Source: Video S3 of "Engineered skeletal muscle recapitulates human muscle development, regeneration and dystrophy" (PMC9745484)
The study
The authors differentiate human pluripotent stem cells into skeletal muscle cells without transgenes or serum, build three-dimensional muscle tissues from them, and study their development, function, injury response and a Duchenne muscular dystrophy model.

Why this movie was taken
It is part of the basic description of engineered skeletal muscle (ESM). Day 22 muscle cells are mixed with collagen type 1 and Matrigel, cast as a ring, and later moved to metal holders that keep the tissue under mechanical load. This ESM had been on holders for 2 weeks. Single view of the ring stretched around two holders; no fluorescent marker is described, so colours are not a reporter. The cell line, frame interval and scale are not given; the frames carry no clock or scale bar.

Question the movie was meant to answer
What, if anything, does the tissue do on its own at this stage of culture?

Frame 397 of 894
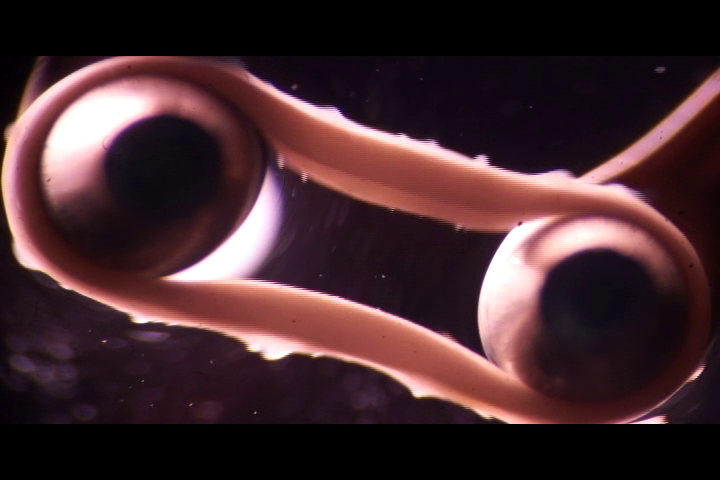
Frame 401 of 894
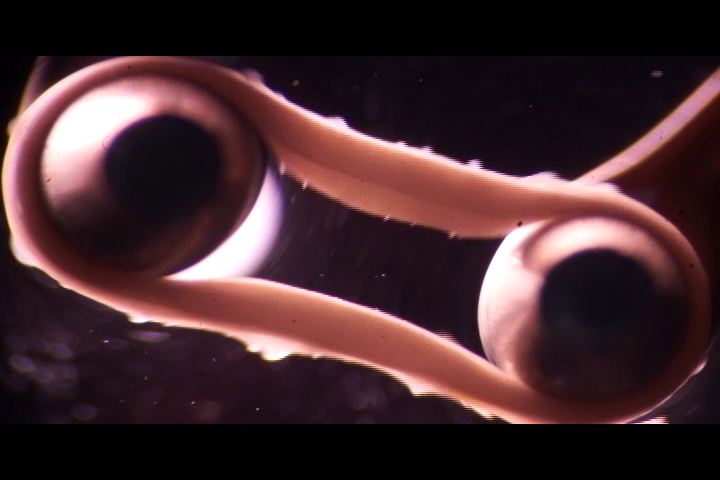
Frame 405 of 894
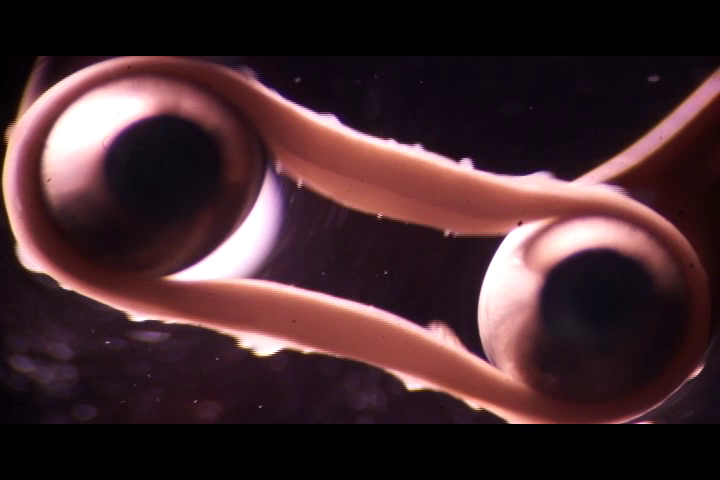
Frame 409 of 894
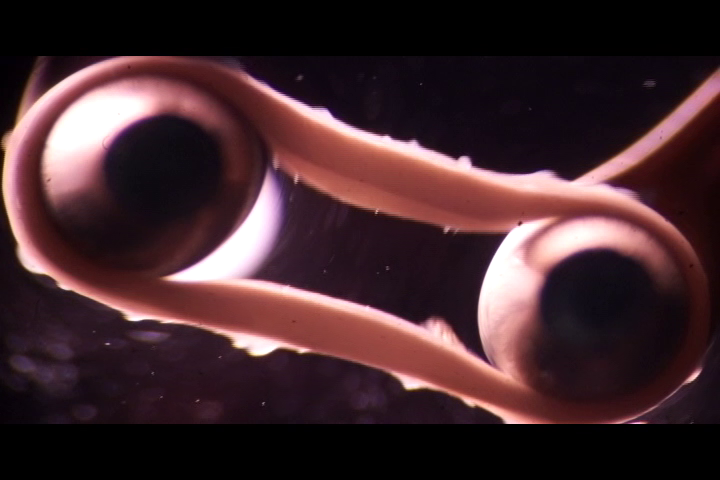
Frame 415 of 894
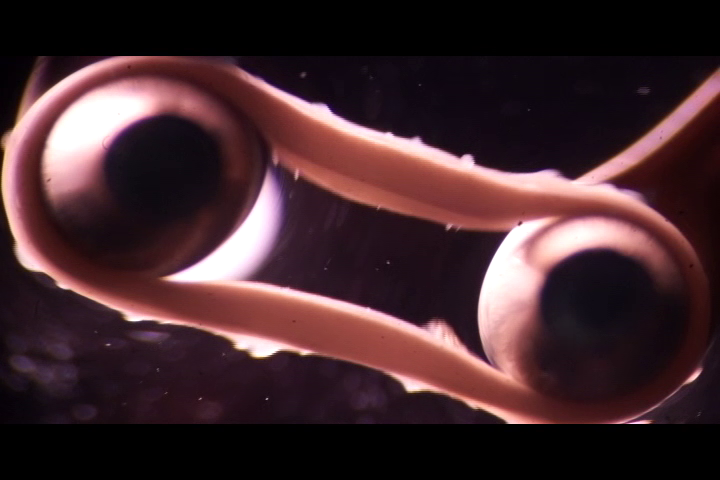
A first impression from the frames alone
The site of shortening appears to travel one way around the ring, in the same order in both episodes. Seen and recorded in the notes: both arms are first carried toward the strand-side holder, then the upper arm shortens, then tissue converges on the junction of the far loop and lower arm. These regions are neighbours taken in one direction around a closed ring. Established knowledge: an action potential crosses a muscle fibre in milliseconds, and separate adult skeletal fibres are not electrically coupled. Inference: spread over many frames would suggest slow relay between myotubes (incomplete fusion, gap junctions, stretch activation or calcium signalling) from a fixed start site. The main rival is near-simultaneous activation of regions with different contraction speeds, where fast regions win first and slow regions pull later. No real frame interval or scale is given, so speed cannot be calculated.

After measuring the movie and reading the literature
Lab-grown muscle ring shortens region by region
In 2 of 2 spontaneous twitches of one human lab-grown muscle ring, the end nearest one holder moved first and the far regions shortened last, but the shortening did not pass in simple order once around the ring.

What would settle the cause cannot be run here: there is no calcium signal, drug, stimulation or cut ring. Only two twitches of one ring were available, so I report an order, not a mechanism.

Both twitches stand far above rest, peaking near frames 403 and 689, and fixed points on the left holder and strand stay within 0.1 pixel. I followed natural bumps on the tissue edge.

In 2 of 2 twitches, tissue from both arms is first drawn toward the strand-side loop. Upper-arm bumps then reverse, the right end first (frames 397 and 681) and the left end last (401 and 685). Bumps on the inner edge agree, by about one kept step. The junction of far loop and lower arm is first stretched, then shortens by 7 to 8 percent, reaching half shortening at 405 and 691. The two patterns correlate at 0.95.

The claim of travel one way around the ring does not hold. In 2 of 2 twitches the far-loop segment shortens after the junction it should precede, and the top-left segment only lengthens. The lower-arm piece beside the first holder, expected last, ties with the far junction in one twitch and follows by one kept step in the other.

Even the upper-arm sweep has limits. Its steps are one or two kept frames. Timed by deepest shortening, the order holds in the first twitch and not in the second. The outer edge shortens more than twice as much as the inner edge, so bending contributes. A slight early shortening of the mid lower arm is near tracking error.

Two readings remain close. Late segments are stretched before they shorten, which fits activation in sequence, by muscle relay or by the neurons the paper finds in these tissues. Late segments also stay short longer, which fits simultaneous activation of slower tissue. If the video runs in real time, as interlacing suggests but does not prove, the longest lags exceed the 0.1 second contraction time of stimulated nine-week tissue (Fig 5C); this ring is younger and may be slower.

Video S2, an organoid, also recruits its arms apart: 6 of 6 lower bumps start at 212-214 and 4 of 4 upper bumps at 221-222, but its two peaks differ. Staggering occurred in both tissues; the repeated order was seen only in this ring.

The paper's text and Figs 3-5 mention only spontaneous contraction; other figures were not opened. The nearest paper opened, PMC5760720, reports spontaneous contraction and calcium transients without regional order in the passages read. Staggering is unsurprising in immature muscle, so interest is modest.

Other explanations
1) Near-simultaneous activation with regional differences in strength and speed, ~40%. For: half-shortening lasts ~4 frames in right loop and U6-U5 of twitch 1 (8 in U6-U5 of twitch 2), 6-8 in the rest of the upper arm, 8-10 in the late group. Against: early segments may only look brief because late ones re-stretch them. Not excluded.
2) Neural drive with fixed delays (one form of staggered activation, ~15-20%). For: NSG2+/STMN2+ neurons in ESM (Fig 4D, a check, day 60). Untested, no curare.
3) Stretch activation of late segments: compatible, untested.
4) One contracting site dragging passive tissue: unlikely as the whole story, since separate segments shorten at different times; but bending inflates the outer-edge values.
5) Artefact (shake, drift, edge sliding, interlace): <5% for the event and the initial convergence; 1-2 px error could blur one-step differences in order.

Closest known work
Nearest opened: PMC5760720 (passages): hPSC-derived 3D muscle bundles contract spontaneously after 10-14 days with spontaneous calcium transients. Same phenomenon; no regional order in passages read. Left as new: only the measured regional order in 2 twitches of one ring.
PMC7064368 (opened, a check, passages): C2C12 strips contract spontaneously, more often with neurons; force and rate, no regional order.
PMC10730704 (opened, a check, passages): human neuromuscular cultures, spontaneous muscle activity blocked by curare; supports the neural rival.
PMC4337710 (abstract only): primary human myobundles contract spontaneously.
PMC13492994 (abstract only): synchrony and heterogeneity metrics from brightfield video of cardiac microbundles.

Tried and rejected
TV-L1 flow gave runaway vectors. Large-search tracking jumped on smooth edges and dark dots. Dots R1, R2, L4 did not move with tissue (likely dirt on optics); D8-D11 unstable; U1 and U8 slid along the edge; all dropped. One script failed for a missing file, redone. Eight searches returned no title or opening on regional order of contraction in an engineered skeletal ring; only three papers were read, by keyword.

